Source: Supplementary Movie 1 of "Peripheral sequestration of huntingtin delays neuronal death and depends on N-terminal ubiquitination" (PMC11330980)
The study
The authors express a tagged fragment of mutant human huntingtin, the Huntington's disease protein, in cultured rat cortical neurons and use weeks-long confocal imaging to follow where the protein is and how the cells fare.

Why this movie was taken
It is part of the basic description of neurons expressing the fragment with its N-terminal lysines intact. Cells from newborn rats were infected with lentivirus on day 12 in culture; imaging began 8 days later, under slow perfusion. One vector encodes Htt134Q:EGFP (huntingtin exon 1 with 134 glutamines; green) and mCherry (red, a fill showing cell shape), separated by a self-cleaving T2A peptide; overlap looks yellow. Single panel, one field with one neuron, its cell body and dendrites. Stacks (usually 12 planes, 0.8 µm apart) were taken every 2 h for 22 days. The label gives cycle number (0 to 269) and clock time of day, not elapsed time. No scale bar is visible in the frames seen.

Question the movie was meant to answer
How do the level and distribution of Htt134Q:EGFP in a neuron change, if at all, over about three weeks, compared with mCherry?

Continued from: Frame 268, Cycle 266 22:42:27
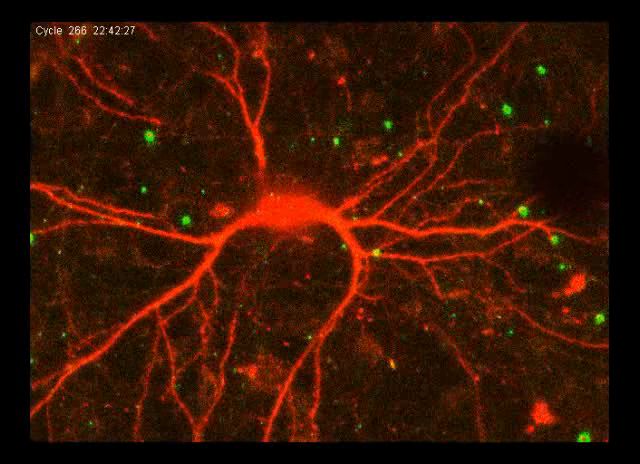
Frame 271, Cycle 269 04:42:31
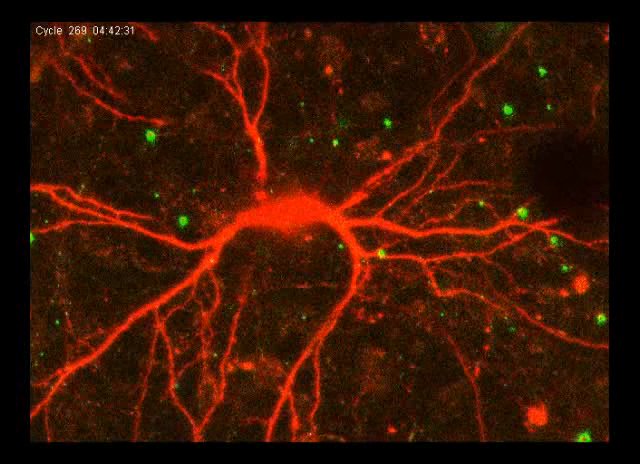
The neuron ends the recording with its mCherry-filled soma and arbor intact and nearly depleted of soluble Htt134Q:EGFP, with no recovery and no somatic inclusion in these last 6 hours. Over the whole film its soluble fragment rose early, began to fall in the dendrites from about cycle 24, shifted into the probable nucleus around cycles 54-70, and left the soma mainly between about cycles 120 and 163. As it fell, compact EGFP-rich puncta appeared off the soma and main dendrites, from none in the first days to more than twenty, most of which now stay in place. Degradation and aggregation into such puncta are both candidate routes for the loss, though the puncta cannot be assigned to this neuron. T2A with long-lived mCherry cannot exclude late reduction of synthesis, and bleaching may contribute. The main dendrites remain unbeaded, so no toxicity is visible in this one cell.

Around it, phagocyte-like cells still remodel: the lobed body among the distal dendrites splits into two lobes at cycle 267 and rounds up by 269. Beside the middle lower dendrite, mCherry-channel granules multiply by 268 as a thin side branch fades. Local engulfment is possible, but a depth shift is at least as likely. A hazy EGFP patch appears at a distal branch, perhaps the motile cell returning. The side-branch spot persists, its identity unresolved.

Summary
The neuron makes Htt134Q:EGFP and mCherry from one transcript, so the two can diverge through differences in turnover, location or detection. At cycle 0 the fragment was diffuse in soma and dendrites, with a relatively fragment-poor nucleus. Its signal rose over the first day, mostly at cycles 7-13, and its dendritic share peaked around cycles 16-24. From then on that share fell steadily, reaching a floor by about cycle 177. The probable nucleus went the other way: it filled around cycles 54-62 and by cycle 70 outshone the cytoplasm. The soma centre stayed saturated to about cycle 120, dropped sharply near cycles 138-140 and was nearly empty by cycle 163 (day 13.5), with no recovery to cycle 269 (day 22). Meanwhile compact EGFP-rich, mCherry-poor puncta, absent at cycles 12-24, rose to about ten by cycle 65, twenty or more by cycle 125, and stayed above twenty. No inclusion formed in the soma, and the main dendrites stayed unbeaded. Granular cells and an EGFP-rich motile cell, probably microglia, repeatedly visited without visible damage.

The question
The movie answers this clearly for the pattern, not for the cause. Htt134Q:EGFP changes from a diffuse, mainly cytoplasmic signal to a nucleus-weighted one, then the diffuse signal nearly disappears while mCherry stays strong; concentrated puncta accumulate off the soma and main dendrites over the same days. Cycles 0, 70, 125 and 180 show the sequence, and cycle 269 shows no recovery. A general loss of detection is unlikely, because the puncta stay bright. mCherry in the arbor kept rising to about cycle 120, so synthesis probably continued while the fragment's share was already falling. Degradation, by proteasomes or autophagy, and aggregation into puncta could each remove soluble fragment; neither was tested here. Late reduction of synthesis and bleaching may contribute, the puncta cannot be assigned to this neuron, no nuclear marker was used, and this is one neuron without a stable-huntingtin control.

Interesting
Soluble fragment falls as puncta rise. If the puncta are aggregates in this neuron's own axon, they may draw on its soluble pool; in the companion movie similar puncta sit in or at the tips of thin, axon-like processes. Confidence in the reciprocal timing is high, in the cause low. Filling single axons, photoconvertible huntingtin and aggregate-specific staining, with and without proteasome or autophagy inhibitors, could decide.

The puncta settle down. Only about one in seven kept its place between 2 h cycles at cycles 44-66, but about two in three did after cycle 206, as if small moving aggregates grow or lodge. Many also survive contact by granular cells. Higher-rate tracking with an axonal marker would test it.

The nuclear fragment rises while cytoplasmic fragment is already falling, and it outlasts it. Polyglutamine expansion is reported to weaken huntingtin's nuclear export [PMC11753208]; slower nuclear clearance is another option. Confidence is moderate, because the zone was saturated. A nuclear marker, unsaturated ratio imaging and an export-blocking control would test this.

A motile EGFP-rich cell repeatedly contacts the soma and dendrites (cycles 159-208), with no lasting fragment transfer seen. A role in clearance is speculative, as the loss began earlier. Iba1 staining and microglial depletion would test identity and effect.

